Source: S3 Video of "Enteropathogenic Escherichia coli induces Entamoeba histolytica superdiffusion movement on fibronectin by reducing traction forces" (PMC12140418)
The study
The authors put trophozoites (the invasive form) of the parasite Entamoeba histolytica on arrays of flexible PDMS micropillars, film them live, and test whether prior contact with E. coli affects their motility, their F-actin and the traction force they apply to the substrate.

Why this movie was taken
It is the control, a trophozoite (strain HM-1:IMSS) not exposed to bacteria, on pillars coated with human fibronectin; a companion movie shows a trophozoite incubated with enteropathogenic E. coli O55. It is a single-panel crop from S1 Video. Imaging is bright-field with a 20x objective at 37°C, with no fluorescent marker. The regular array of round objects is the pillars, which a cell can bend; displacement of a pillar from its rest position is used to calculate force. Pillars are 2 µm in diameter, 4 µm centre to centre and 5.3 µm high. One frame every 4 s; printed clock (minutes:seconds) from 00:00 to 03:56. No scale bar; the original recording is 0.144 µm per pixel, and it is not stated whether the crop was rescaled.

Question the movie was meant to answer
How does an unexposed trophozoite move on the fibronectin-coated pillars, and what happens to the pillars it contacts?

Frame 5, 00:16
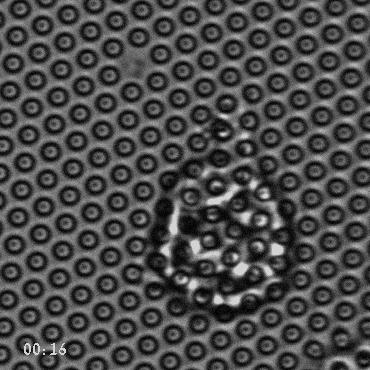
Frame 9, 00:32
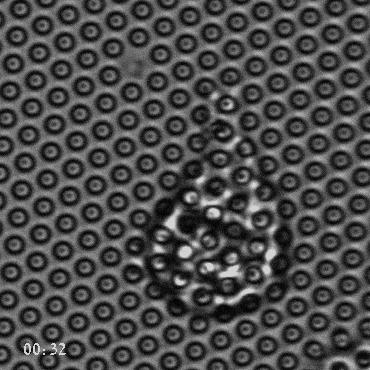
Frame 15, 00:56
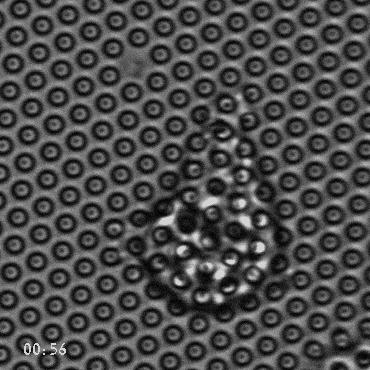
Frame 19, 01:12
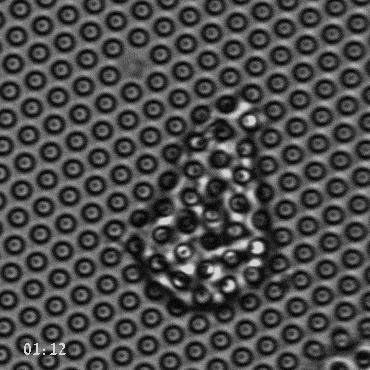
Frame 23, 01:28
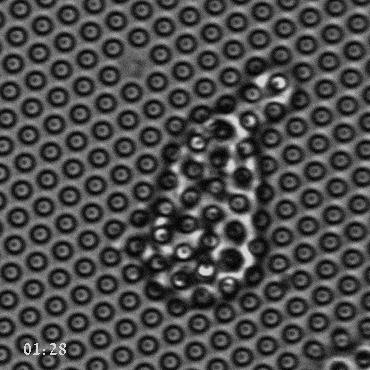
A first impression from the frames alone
A dark disc stays on one post for about a minute, is lost, then re-forms on what appears to be the same post. Frames: an enlarged dark disc sits over one post inside the lower gap-side flank from about 00:12 to 01:12. It stretches along a row at 01:20 and is gone by 01:44–01:52, when that post looks ordinary. A dark disc is centred there again at 02:00–02:08, then slides off by 02:12–02:20. By 03:48 the post shows a normal ring, so it is not a defective post. The notes call these discs mobile vacuoles, but long dwell and return to one site are not obvious for freely drifting vacuoles. Inference: the membrane may repeatedly wrap that post tip like a phagocytic cup, or make a local strong contact; trophozoites are known to be highly phagocytic. A vacuole trapped by the post geometry, or the nucleus resting there, could look the same.

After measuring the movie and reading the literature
Two dark bodies visit one pillar in turn
In one crawling dysentery amoeba, a dark round body sat over one flexible pillar for at least 80 seconds and slid away, and a different dark body then drifted onto the same pillar, which fits bodies moving inside the cell better than the cell gripping that pillar again.

What could not be tested comes first. This is one cell in unlabelled bright field, so what the dark bodies are is unknown. No body was followed from one post to another (0 of 43 tracks), and dark bodies did not clearly stay longer on posts than off.

The first reader saw a dark disc parked over one post, lost, then back, and suggested repeated wrapping of that post. The observation is real. The stage is steady, and a lattice fitted to the pillars puts both episodes on one post. Its intensity is 11-23 in frames 1-20 against 59.3 +/- 1.8 for free posts, returns to 58-81 in frames 24-28 with a normal core, and falls to 14-18 in frames 31-33. Two more brief visits follow, at frames 38-39 and 44-45. The first stay lasts at least 80 s; its start was not filmed.

The wrapping idea is not supported. The first body slides away to the left in frames 20-25. A second, already visible elsewhere at frame 23, crosses about 4 µm between posts in 36 s and lands on the same post at frames 31-32 (montages). That is one traced arrival out of three re-visits; the other two have no traced source, and a grip cannot be excluded for them or for the first long stay.

Visits to posts are common in this cell: 12 of 15 well-covered interior posts had one and four had two or more, and another visit to a given post had a chance of 0.59-0.75. Against that, the target post has both the most visits and the longest stay, about twice the next.

The likeliest reading is mobile vacuoles or macropinosomes, known in this species at 2-5 µm and circulating in 50-60 s (PMC5986921). That is inference. In my first version I suggested that posts hold such bodies. The check weakens this: at the strict threshold 11 of 21 tracks lie on posts (p=0.055; 7 of 15, p=0.20, without the target post). The looser threshold gives 27 of 43, a strong excess, but tracks in one cell are not independent and posts alter contrast: some turn solid bright under the cell.

The source paper does not describe the dark bodies in the passages and figures viewed (Figs 1, 4, 6, 7, 8, S2, S4). It shows F-actin wrapping pillar tops in fixed cells (Fig 6D) and models strong grips in unexposed cells (Fig 8A). In the bacteria-exposed movie there is no clear repeat, and S1 is too coarse. This is a correctly seen, probably ordinary event.

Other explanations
(1) Optics, about 20%: a post seen through locally curved cytoplasm goes solid dark, or solid bright as at 185,253 in frames 9-13. For: bright-field defocus. Against: one body is followed across the gap between posts. It can account for much of the apparent preference for posts. (2) Membrane or F-actin cup (first reader), about 10%. For: the paper shows F-actin podosome-like structures wrapping post tops in fixed cells (Fig 6D). Against: sideways arrival at 1 of 3 re-visits; in Fig 6C WT overlays actin-rich posts keep ordinary rings (weak test). Not excluded for the first 80 s stay (start not filmed) or for the visits at 38-39 and 44-45. (3) Nucleus, about 5%: could be one body, not both. (4) Defective post or debris: rejected, ordinary ring in frames 24-28 and 58. (5) Drift or repeated frames: rejected; S4 Fig also gives drift under 250 nm per recording.

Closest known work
PMC5986921 (opened by keyword), nearest: E. histolytica macropinosomes/vacuoles of 2-5 µm moving through the cytoplasm and circulating in 50-60 s. Same organism, size and timescale; flat substrate. What is left as new is only that such bodies, if that is what they are, are seen over pillars. PMC12140418 (source, opened): F-actin wrapping of pillar tops; fixed cells, no dark bodies. PMC11302856 (opened by keyword): podosome-like structures on fibronectin glass. PMC5617863 (abstract only): osteoblasts attempt to phagocytose micropillars; different cell. Nothing found on vacuoles held at pillars in amoebae (searches 24-27, 32-34, 37).

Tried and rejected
Holding of bodies by posts, as claimed in my first version: strict on-post excess is not significant (11/21, p=0.055; 7/15 without target, p=0.20); the loose excess is (27/43; 24/37 without target) but optics can give it; mean track length on/off posts 2.3/1.8 frames strict, 2.4/3.1 loose, median 1/1 and 1/1.5; complete post-to-post trips 0. 'Hopping from post to post' is withdrawn. Against the ordinary reading: the target has both the longest stay and most episodes, and 80 s is about twice the next. Rim posts excluded because of edge shadow. A bias-control script gave no output and was rerun. S1 comparison abandoned.

